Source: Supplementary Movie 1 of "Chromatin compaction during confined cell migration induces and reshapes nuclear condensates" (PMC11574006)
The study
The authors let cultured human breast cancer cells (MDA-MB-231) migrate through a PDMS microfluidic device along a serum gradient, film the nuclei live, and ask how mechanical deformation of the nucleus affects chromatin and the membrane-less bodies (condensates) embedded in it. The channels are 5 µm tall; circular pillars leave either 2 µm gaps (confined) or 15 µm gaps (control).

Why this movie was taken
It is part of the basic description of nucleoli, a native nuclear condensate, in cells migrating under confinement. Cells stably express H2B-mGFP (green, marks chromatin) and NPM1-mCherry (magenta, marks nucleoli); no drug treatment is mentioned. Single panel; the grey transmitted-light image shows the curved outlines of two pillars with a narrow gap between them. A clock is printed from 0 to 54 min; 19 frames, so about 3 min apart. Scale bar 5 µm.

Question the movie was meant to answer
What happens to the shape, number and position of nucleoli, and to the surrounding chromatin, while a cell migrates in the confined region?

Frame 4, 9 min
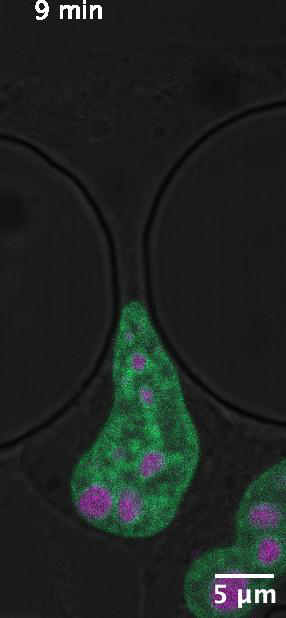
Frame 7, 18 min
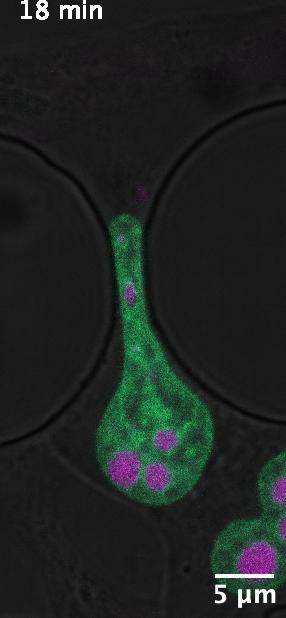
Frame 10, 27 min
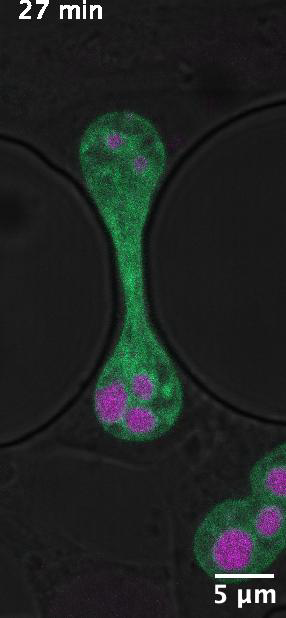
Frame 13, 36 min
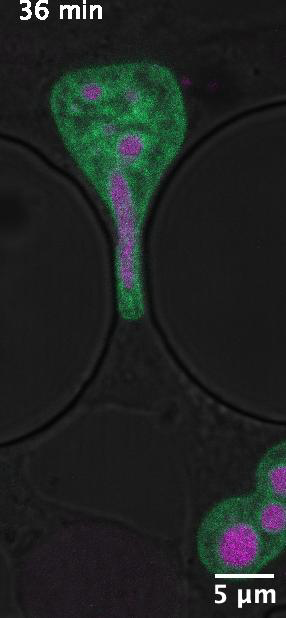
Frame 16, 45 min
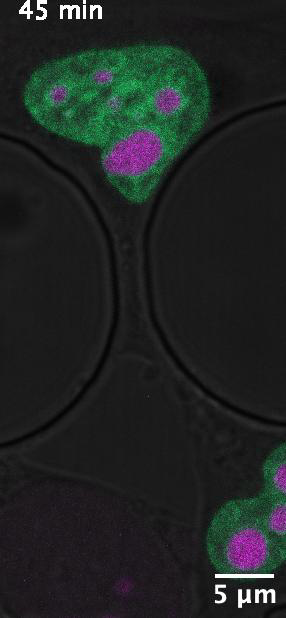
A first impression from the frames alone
The probable rear cell edge follows close behind the nucleus, then is left behind when the nucleus jumps through. Seen: a faint curved edge, with granular cytoplasm ahead of it and a smooth region behind, lies within roughly 1-3 µm of the nuclear rear from about 15 to 30 min. The nuclear tail then runs ahead: the separation is roughly 6 µm at 36 min and over 10 µm at 39 min, while the edge moves only about 1-2 µm in that last interval. Inference: if this is the cell's own rear membrane, the rear could press on the nucleus during threading, but the final jump is not the rear membrane directly pushing it. Elastic recoil, a front pull, or pressure in cytoplasm flowing behind the nucleus fit better. Earlier notes left push, pull and recoil unresolved; this unlabelled edge offers a way to separate them.

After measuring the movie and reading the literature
Cell's back edge creeps while nucleus tail jumps
In the one breast cancer cell that could be measured, the cell's probable back edge followed close behind the nucleus and then fell about 13 µm behind when the nuclear tail shot through a narrow gap, but this widening distance does not show what force drove the jump.

What drives the jump was not tested here: there is no membrane or myosin label, no laser cut, and only one measurable passage (1 cell, 1 of 3 movies). What follows is a description with limits.

As a cell squeezes its nucleus through a gap, the position of its rear may hint at the forces. A faint bright line lies behind this nucleus. It is real: on the nuclear axis it exceeds background by 4.7-9.1 grey levels, with noise of 1 or less, in 9 of 9 frames from 24 to 48 min, and the pillars barely drift. It is probably the cell's own rear: it follows the nucleus, narrows with the funnel and enters the neck at 48 min, while the following cell and right neighbour show separate edges. Without a label this stays inferred.

The edge touches or nearly touches the nucleus until about 21 min, trails by 1.5 to 3.6 µm to 33 min, then by 7.7 µm at 36 and 12.8 µm at 39 min. The nuclear tail makes two steps of 6.4 and 6.7 µm while the nuclear front moves 1.5 and 0.5 µm, so the nucleus shortens from 26.9 to 15.8 µm. Several micrometres of granular cytoplasm separate rear and nucleus during the jump, making direct contact pushing then unlikely.

The wider inference is weaker. The rear is a wide edge in a funnel and the tail a narrow plug in a neck. From 36 to 39 min the cell loses 14.7±2.3 µm² upstream, close to the 13.9 µm² of neck vacated by the tail, and the cytoplasm between them keeps its area. In that interval distance grows without a gain in volume between them. This does not hold earlier: from 30 to 36 min the cell lost 29.4±2.9 µm² and the nucleus 40.2, and the area behind the tail rose, so the rear did lag. The edge's step doubled when the tail first jumped, but a nearly equal step at 45-48 min came with no jump. Rear pressure, recoil and front pull all remain. The reader's proposal that this edge separates them is not borne out, although excluding contact push is reasonable.

Further limits are projected areas, an uncertain right boundary, and a clock that says 3 min where Fig. 1e says 5.

The paper's Figs 1, 2, 3 and 6 and supplement text show no rear tracking; Figs 4 and 5 were not viewed. A sentence on rear-end contraction was removed in review. The nearest paper opened, PMC11338266, already proposes pulling, pushing and elastic release; the most direct one by title could not be opened. New here is one track in one cell.

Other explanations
Probabilities are for the main driver of the jump; the remaining 15% is other or mixed. All are untested.

1. Nuclear tail recoil or surface tension, about 35%. For: front nearly still, length 26.9 to 15.8 µm, rear part already smaller (36.8 vs 93.7 µm² at 33 min); at 30-33 and 30-36 min the nucleus left faster than the rear followed. Against: does not explain rear-edge motion after 42 min.

2. Hydraulic push by a contracting rear, about 30%. For: edge step rises from 1.1 to 2.4 µm in the interval of the first tail jump; 33-39 min balance; plug constant at 36-39. Against: edge stalls at 30-33; lag in volume over 30-36; an almost equal edge step (2.3 µm) occurs at 45-48 with no nuclear jump; one coincidence only.

3. Front pull, about 15%. For: the paper's schematic. Against: nuclear front slows, though weakly informative in open space. The cell front could not be tracked.

4. Direct contact push by the rear, about 5% for the jump. Against: 3.6-12.8 µm of granular cytoplasm between them at 33-39 min. For early threading it stays open: they touch or nearly touch in frames 6-8.

Rivals to the observation: edge belongs to a neighbour, about 15% (the follower and the right neighbour show separate edges); drift, focus or uneven frame spacing creating the separation, about 3% (drift at most 1.9 px; but movie and figure clocks disagree).

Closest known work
Nearest opened: PMC11338266 (Sci Adv 2024; passages read). Same: cancer cell nuclei accelerate in a channel, read as elastic release plus rear pushing and front pulling. Differs: compliant hydrogel channels; no rear-edge distance or area balance in the passages read.

PMC12867410 (Nucleus 2026 review; passages read): rearward cortex contraction may give a pressure difference that moves nuclei of cells like MDA-MB-231 into constrictions, besides front pull and the piston idea. Same question, no such track in the passages read.

PMC7480866 (PLoS Comput Biol 2020; passages read): simulation of rear squeezing aided by fluid pressure and incompressibility. PMC9376816 (Adv Sci 2022; passages read): nucleus as a drop with surface tension, another geometry.

PMC11234373 (Keys et al., J Cell Sci 2024, 'Rear cortex contraction aids in nuclear transit during confined migration by increasing pressure in the cell posterior'): could not be opened, known only by its title in a reference list. It may already contain rear-to-nucleus tracks; I cannot tell.

Left as new: one unlabelled distance and area track of rear edge against nuclear tail, in one cell.

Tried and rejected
Using the lag between edge and tail to rule out rear push: rejected, since the data do not separate push, pull and recoil. A claim that rear and nucleus stay volume-matched throughout: withdrawn, because 30-33 and 30-36 min fail. A claim that the largest edge step is special to the jump: weakened, because 2.3 µm recurs at 45-48 min. The jump as one burst of nuclear flow: only partly true; nuclear transfer across y=270 was 19.6, 15.7, 12.9 µm² before and 27.3 then 9.4 during, so the second fast tail step comes while transfer falls. An area estimate with the right side left open varied too much and was replaced by two closures with jitter. Cell-front tracking abandoned. Other movies unsuitable.

